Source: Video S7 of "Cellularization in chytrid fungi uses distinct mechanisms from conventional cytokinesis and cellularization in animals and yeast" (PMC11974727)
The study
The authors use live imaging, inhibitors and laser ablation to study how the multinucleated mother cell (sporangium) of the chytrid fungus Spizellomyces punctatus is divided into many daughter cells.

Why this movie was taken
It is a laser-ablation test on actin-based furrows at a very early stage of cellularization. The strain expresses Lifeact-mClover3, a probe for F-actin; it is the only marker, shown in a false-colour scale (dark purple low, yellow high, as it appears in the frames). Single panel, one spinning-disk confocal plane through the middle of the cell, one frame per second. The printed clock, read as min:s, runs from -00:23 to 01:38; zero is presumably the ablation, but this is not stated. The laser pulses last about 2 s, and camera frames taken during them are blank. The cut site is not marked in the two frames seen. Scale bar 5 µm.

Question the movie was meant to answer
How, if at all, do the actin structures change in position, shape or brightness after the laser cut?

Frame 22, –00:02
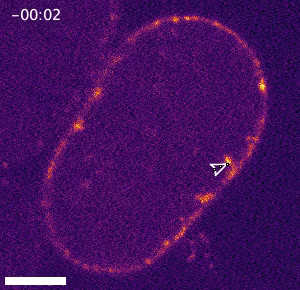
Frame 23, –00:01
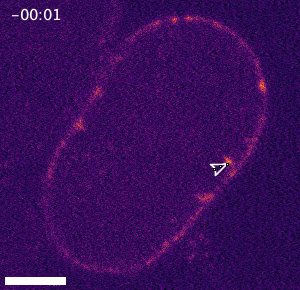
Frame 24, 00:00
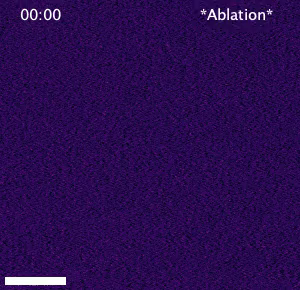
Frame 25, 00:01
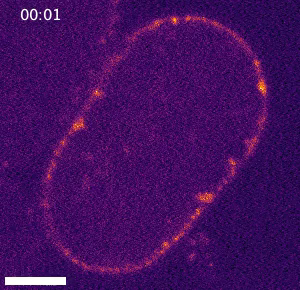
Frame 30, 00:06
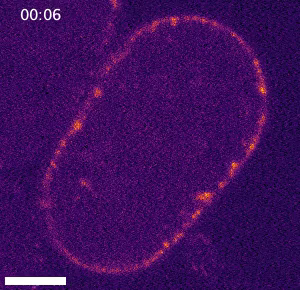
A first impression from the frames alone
A young, unconnected furrow drops to the cortex within seconds of the cut, while its neighbour stays put. Seen: the actin inner edge goes from about 1.5 µm deep before the pulses to about 0.9 µm at 00:01 and about 0.6 µm by 00:05–00:06. The drop slows as it goes, and the neighbour a few µm away is unchanged. Established: severed loaded structures relax fast and then slow against drag. Inference: even before any cell-wide actin lattice exists, something holds this furrow inward. It could be a tense rim running out of plane, actin stiffness opposing membrane tension, or a tether from the tip to something unlabelled such as a centrosome or microtubules. The tether idea fits collapse toward the cortex better than tension within the furrow, because a furrow pulled only by its own base should not need release to move outward. Tip destruction may explain part of the first step.

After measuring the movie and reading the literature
Laser-hit young furrow shortens, then regrows
In the one cut shown, the actin of a very young furrow in a chytrid mother cell shortens by about 0.7 µm within seconds of the laser and recovers in under a minute while the next furrow keeps its depth; the authors already caption this as recoil, and the movie cannot say how much is movement and how much is destroyed actin.

First, what cannot be settled. There is one cut, in one cell, with no bleach-only pulse, no membrane marker and no drug control. A test I added also went against simple movement: if the furrow's actin had slid outward, pixels nearer the cortex should have brightened. The target lost 8.2 units and gained 0.6, less than the neighbour gained or than the target usually gains in uncut stretches. So loss of actin is a large part of the event.

What is seen is still clear. The inner edge of the targeted furrow's actin went from 1.5-1.6 µm deep to 1.13 µm at one second and 0.83 µm at five seconds on the clock. Its centroid went from 1.41 to 0.76 µm, slowing with a time constant near 1.2 s, and then stayed short of the cortex. The neighbouring furrow, about 4 µm away, kept its depth (0.00 change). A drop of 0.4 µm or more occurred in 0 of 105 uncut windows of the target and 0 of 105 of the neighbour. It occurred once, without laser, in a third small protrusion about 2 µm away, so young furrows can shorten quickly by themselves. The furrow's band lost about half its signal. It then re-extended at about 0.017 µm/s and regained its depth by about 40-55 s.

Cause is inferred. Partial destruction plus outward recoil is my first choice at 45%: after the pulses the inner bright spot kept shifting outward and brightened, and the timing resembles the paper's Stage 3 recoil and repair. Destruction or bleaching alone is close behind at 35%. Turgor or membrane tension pushing the fold out is established only for yeast endocytic pits. A tether at the tip is not favoured: the arrowhead, if it marks the aim, lies about 0.4 µm cortex-ward of the inner end, and a tip cut from below should move inward. But that offset is about the size of the damage spot, so the argument is weak. Figure 7 draws pulling strands with a question mark at the tips of later furrows, so the question is the authors' own.

The source paper already reports the main event: its text and Video S7 caption say that very early furrows recoil where severed. Figures 6, S5, the first page of S6 and 7 do not plot this cell. Only a depth curve for one furrow, its still neighbour, its actin loss and its regrowth are added here.

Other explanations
A. Mostly destruction or bleaching of actin, fold depth unknown: about 35%, raised. For: 48% loss, deep part emptied, almost no gained pixels. Against: the inner edge keeps moving outward 00:01-00:05 after the pulses (tau 1.2 s) while its bright spot shifts and brightens, and regrowth advances from shallow to deep instead of filling in at the old depth (kymograph). Ongoing disassembly could imitate part of this.

B. Release of an inward tether at the tip: about 8%. For: Figure 7 itself draws strands marked "?" pulling at the Stage 2 tip, and centrosomes stay at the leading front. Against: the drawn arrowhead, if it marks the aim (unstated), is about 1.0 µm deep and the inner-end centroid 1.4-1.5 µm; a cut below the tip should free it to move inward. The offset is about 0.4 µm, about the stated damage size, so this is weak evidence.

C. Tilt or slide out of the single plane: about 6%. For: signal lost in plane; the regrown furrow sits 0.5-0.9 µm along the cortex from the old one. Against: neighbour and cortex unchanged.

D. Coincident spontaneous retraction: about 5%. For: 1 such event at the third site. Against: 0 of 105 windows in the target, exact timing.

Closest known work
Nearest: PMC11974727 (opened), the source paper; same movie, same recoil. What is left as new is only the measured depth curve, outward direction, still neighbour, signal loss and regrowth in 1 furrow.
PMC4958320 (opened, passages): laser cut of newly formed Drosophila cellularization furrows gives immediate recoil. Same test; there a connected network spreads in plane, here one fold shortens.
PMC4627814 (opened, passages): yeast theory, turgor opposes invaginations and actin holds them. Same proposed force balance; far smaller pit, no laser.
PMC6855841 (opening of abstract only): actomyosin-dependent invagination in Sphaeroforma.
PMC5673306 (opening of abstract only): cortical laser microsurgery in vertebrate cytokinesis.

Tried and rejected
Raw tip depth with the arrowhead left in gave a false jump to 2.1 µm in frames 19-23; masked in a check. Spontaneous target drops of 1.09 and 0.89 µm in a check probably came from breaks in the thresholded outline, so the null was redone with a centroid and counted. The earlier statement that the second step must be motion is withdrawn: the gain/loss test did not show displaced signal. That test has limits: it was run on shape-changing furrows, and a dimmed structure that moves may gain little. The earlier third-site distance (2.7 µm) is corrected to about 2 µm. Whole-cell drift and global bleaching rejected. Media-7 is too slowly sampled and has no laser.

